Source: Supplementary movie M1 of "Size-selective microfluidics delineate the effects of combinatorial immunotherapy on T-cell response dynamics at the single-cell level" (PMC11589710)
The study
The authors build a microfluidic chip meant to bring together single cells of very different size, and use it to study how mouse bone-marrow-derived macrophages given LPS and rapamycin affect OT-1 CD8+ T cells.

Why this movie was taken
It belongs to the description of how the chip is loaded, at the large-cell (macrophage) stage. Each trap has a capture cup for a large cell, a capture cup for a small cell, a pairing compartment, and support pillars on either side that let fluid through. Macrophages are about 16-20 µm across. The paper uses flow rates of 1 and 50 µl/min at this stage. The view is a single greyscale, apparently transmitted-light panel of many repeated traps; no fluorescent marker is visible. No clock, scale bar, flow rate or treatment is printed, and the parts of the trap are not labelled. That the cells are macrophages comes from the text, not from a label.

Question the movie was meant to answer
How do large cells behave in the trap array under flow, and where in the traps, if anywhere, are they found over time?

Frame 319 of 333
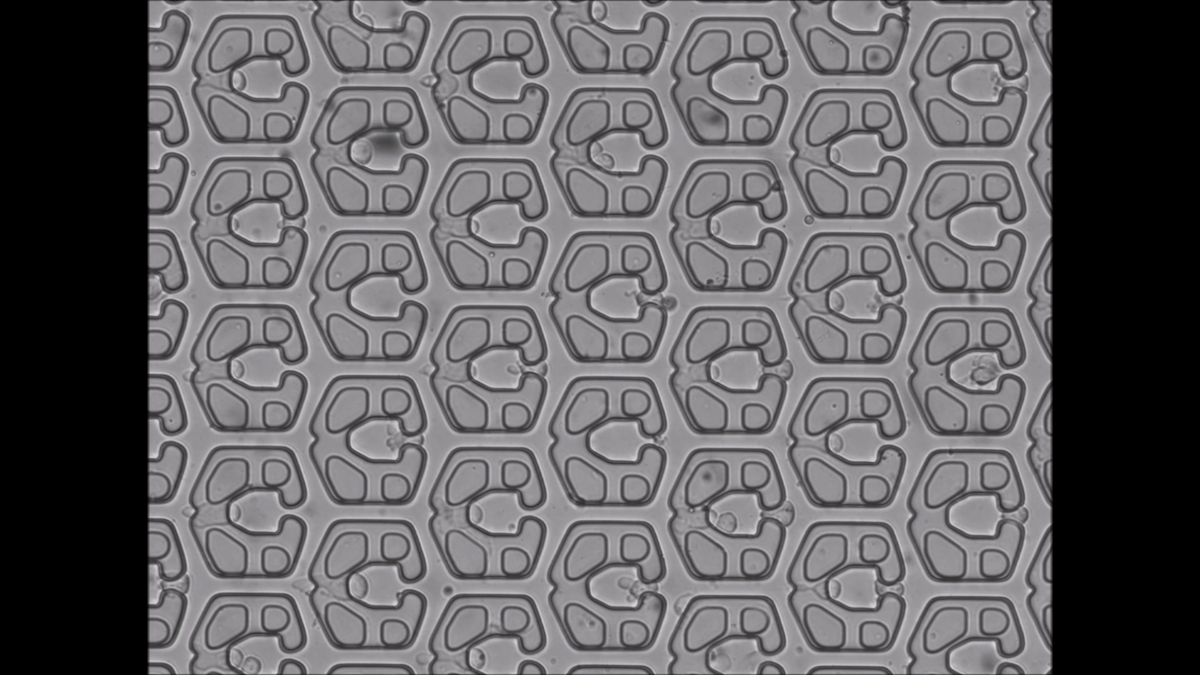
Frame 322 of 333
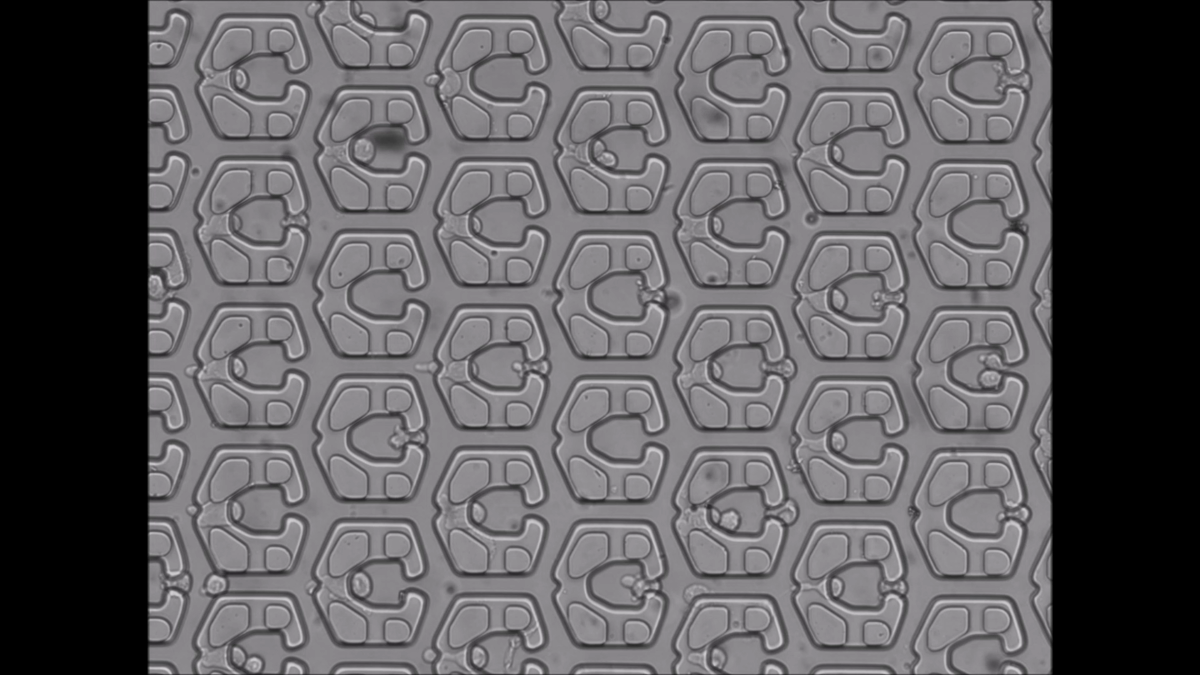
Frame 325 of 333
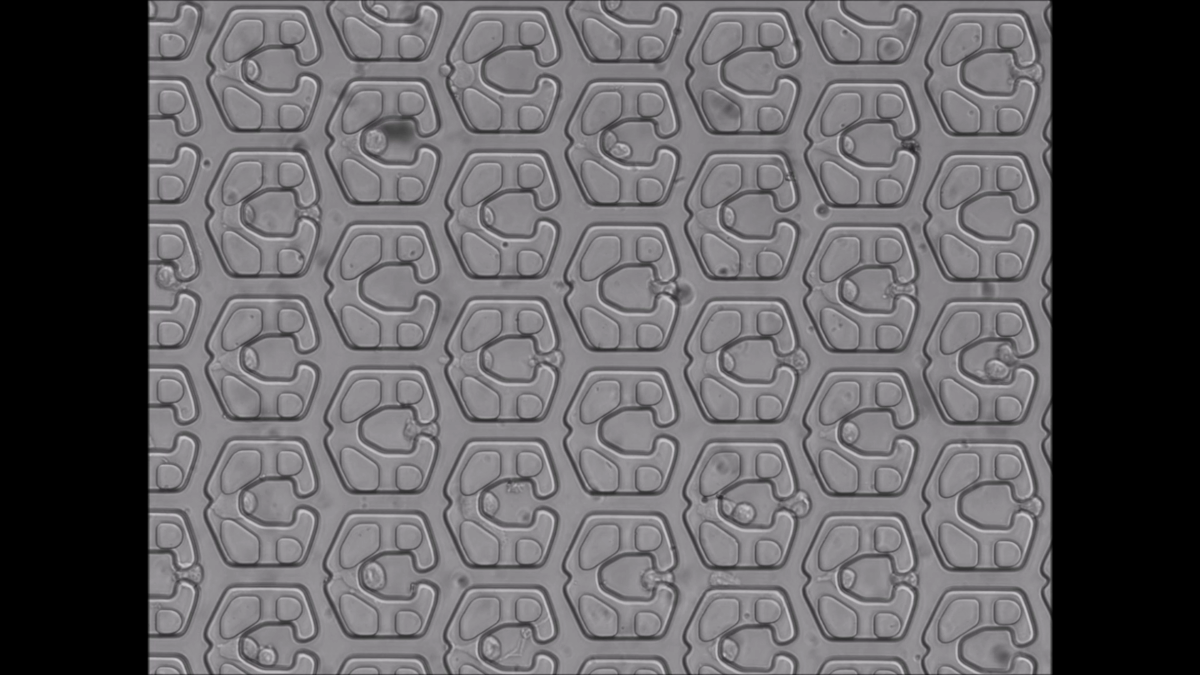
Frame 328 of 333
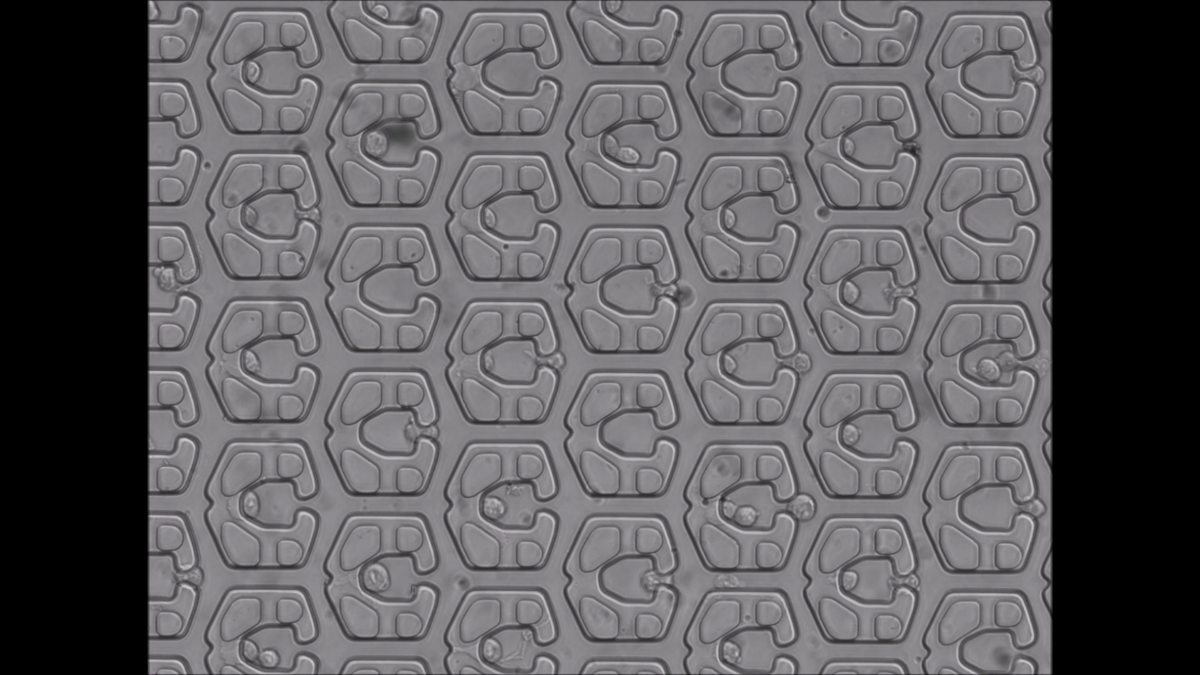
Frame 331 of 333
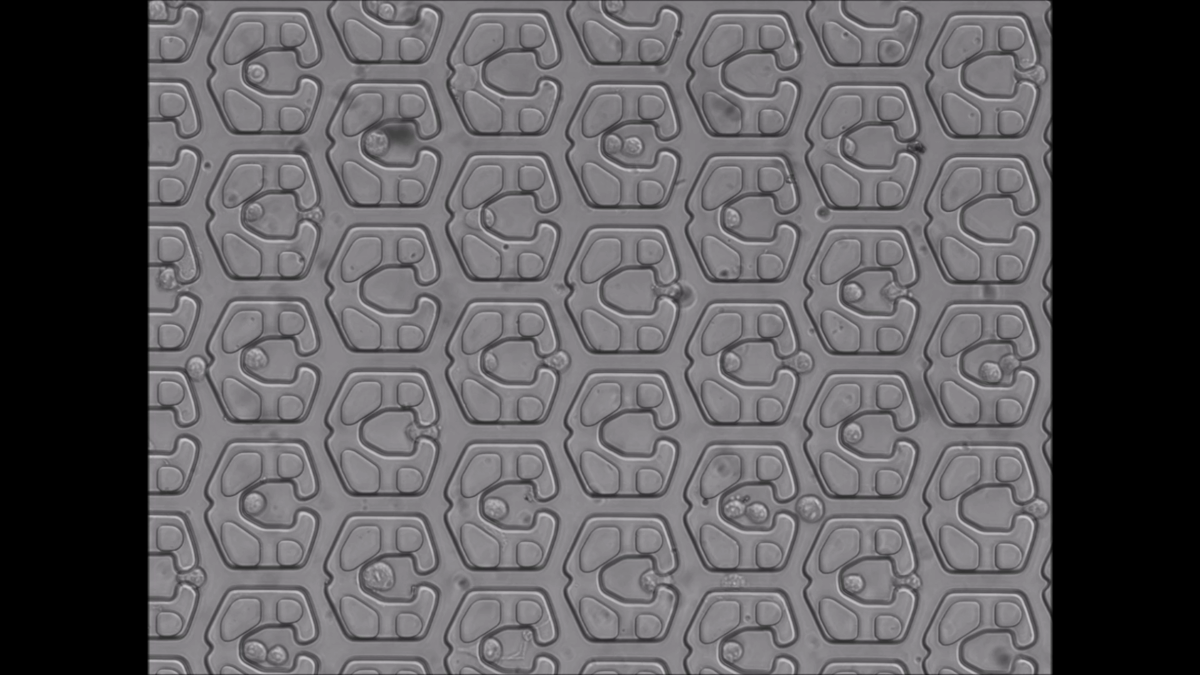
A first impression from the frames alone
Stretched macrophages recoil and round up together across the array. Seen: at frames 313-322 many cells rest a rounded end on the far wall with a pale flattened part in the shallow passage. From frame 325 these extensions shorten, mouth lobes pull back, and by frame 331 many bodies are near-spheres clear of the wall. Inference: the driving pressure fell and cortical tension and stored elasticity restored the shape, so the array could act as a parallel whole-cell relaxation assay. The background describes loading, not recovery. Some extensions persist, so recovery may differ between cells. Focus and field position change at 322-325 and the elapsed time is unknown.

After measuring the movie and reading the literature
Squeezed macrophages round up after flow drops
In the last pictures of the movie, 14 of 17 macrophages held in traps lose signal from the thin gaps they had been pressed into and most look rounder, as white blood cells are known to do once a deforming pressure is removed, although the pressure here was not recorded and a weak back-flow may have helped.

What is not tested comes first: no pressure log, clock or inhibitor exists for this movie, so the cause of the event is inferred.

While fluid is driven from mouth to nose, macrophages in a pairing compartment are pressed on the far wall and part of each is drawn into the thin gap under the trap. Seventeen of 28 fully visible traps held such cells. In the last distinct images (322, 325, 328, 331) these extensions shorten and most bodies look rounder.

Focus inverts at 322 and the field shifts until 325, a fair reason for doubt. Between 325 and 331 the traps are nearly fixed. Passage signal fell in 14 of 17 cells while four empty traps stayed flat, and visible body area rose in 13 of 15. In the cleanest step, 328 to 331, area rose in 12 of 15 and the difference image shows almost only cells, but passage signal fell in only 11 of 17, and area had not grown in the step before. Extensions still visible in traps 6 and 8 at 331 show that such structures could be seen at that focus. I accept the retraction as real, but not as a smooth or timed course.

Cells jammed in the mouth bear on the cause. In traps 15, 16, 23 and 24 material moved outward, with one cell leaving; in 13 and 26 it moved inward; one cell wedged at the nose withdrew its outer lobe but stayed. A single current would not explain all of these; loss of driving pressure followed by recovery of the cells could. Yet 8 of 11 mouth cells and most compartment bodies moved mouthward, and channel debris seems to do so too (by eye), so a weak back-flow probably contributes. In M2, reversal carries several round macrophages to the mouth and leaves others; in M3, with forward flow, some extensions are seen again (not counted).

The paper says flow deforms and squeezes cells in, and Fig. 2e-h shows deformed and round states; it does not mention recovery. The physics is long known: leukocytes expelled from a pipette become round in minutes, and a parallel chip reported fast tongue retraction for spheroids at zero pressure. This is a familiar behaviour in a new setting. The assay proposal is untested: four images without a clock give no rate. Two-way resolution of mouth-held cells is the less expected detail and could be checked with a logged pressure step and a backflow control.

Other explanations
(1) Weak reversed flow or back-pressure (about 25% as main cause; likely as a contributor). For: 8 of 11 mouth cells outward, compartment centroids shift 2.2 px mouthward (median), cell 23 expelled, channel debris apparently shifting mouthward, and the protocol's next step is reversal. Against: 13 and 26 go inward and trap 1 stays. Cells remaining near the far wall is weak evidence, because some in M2 also stay there during reversal.
(2) Focus change hides extensions (about 5%). For: focus does flip at 319->322, the thin part is faint, and the cleanest step alone gives only 11 of 17. Against: extensions are visible after the flip at 322 and 325; area rises in 12 of 15 at fixed focus (328->331); extensions remain visible in traps 6 and 8 in the same image.
(3) Different cells or a splice (about 2%). Against: the same traps, debris and smudges persist.
(4) Active retraction by living cells set off by unloading (few %, not separable from passive recoil without a time scale).

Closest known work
NEAREST: PMC10225623 (opened, passages): T cells aspirated into a micropipette, expelled, relax to a round shape in 1-2 min (naive) or 3-5 min (activated); leukocytes described as viscous drops rounded by cortical tension, citing Evans & Kukan 1984 and Tran-Son-Tay 1991 (not opened). Same: leukocyte rounding after pressure removal. Differs: one timed cell at a time, T cells.
PMC10045894 (opened, passages): parallel aspiration chip; spheroid tongues retract within tens of seconds when pressure returns to zero, with a backflow control. Same: parallel release. Differs: spheroids.
PMC12340534 (opened, passages): chondrocyte recovery after compression, about 40 s.
PMC6413237 (opened, passages): on-chip single-cell aspiration; no recovery curve in the passages; cites a microfluidic pipette array, Lee & Liu 2015 (not opened).
PMC13303521 (not opened, abstract opening only): red-cell recovery time in a constriction.
LEFT AS NEW: only the setting, macrophages in a pairing-trap array, not found in ten searches of open papers' titles and abstracts.

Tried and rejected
Per-column tip detection was too noisy and is not used for counts. Whole-image sharpness only located the focus jumps. The claim of a smooth, progressive rounding was dropped: area does not grow at 325->328. Mouth centroids at 322 (other focus) and for trap 23 at 331 (cell outside the window) are not used; traps 3 and 24 lie near the field edge. Fitting rounding times was dropped: no clock, four distinct images. Channel debris was not tracked by script.

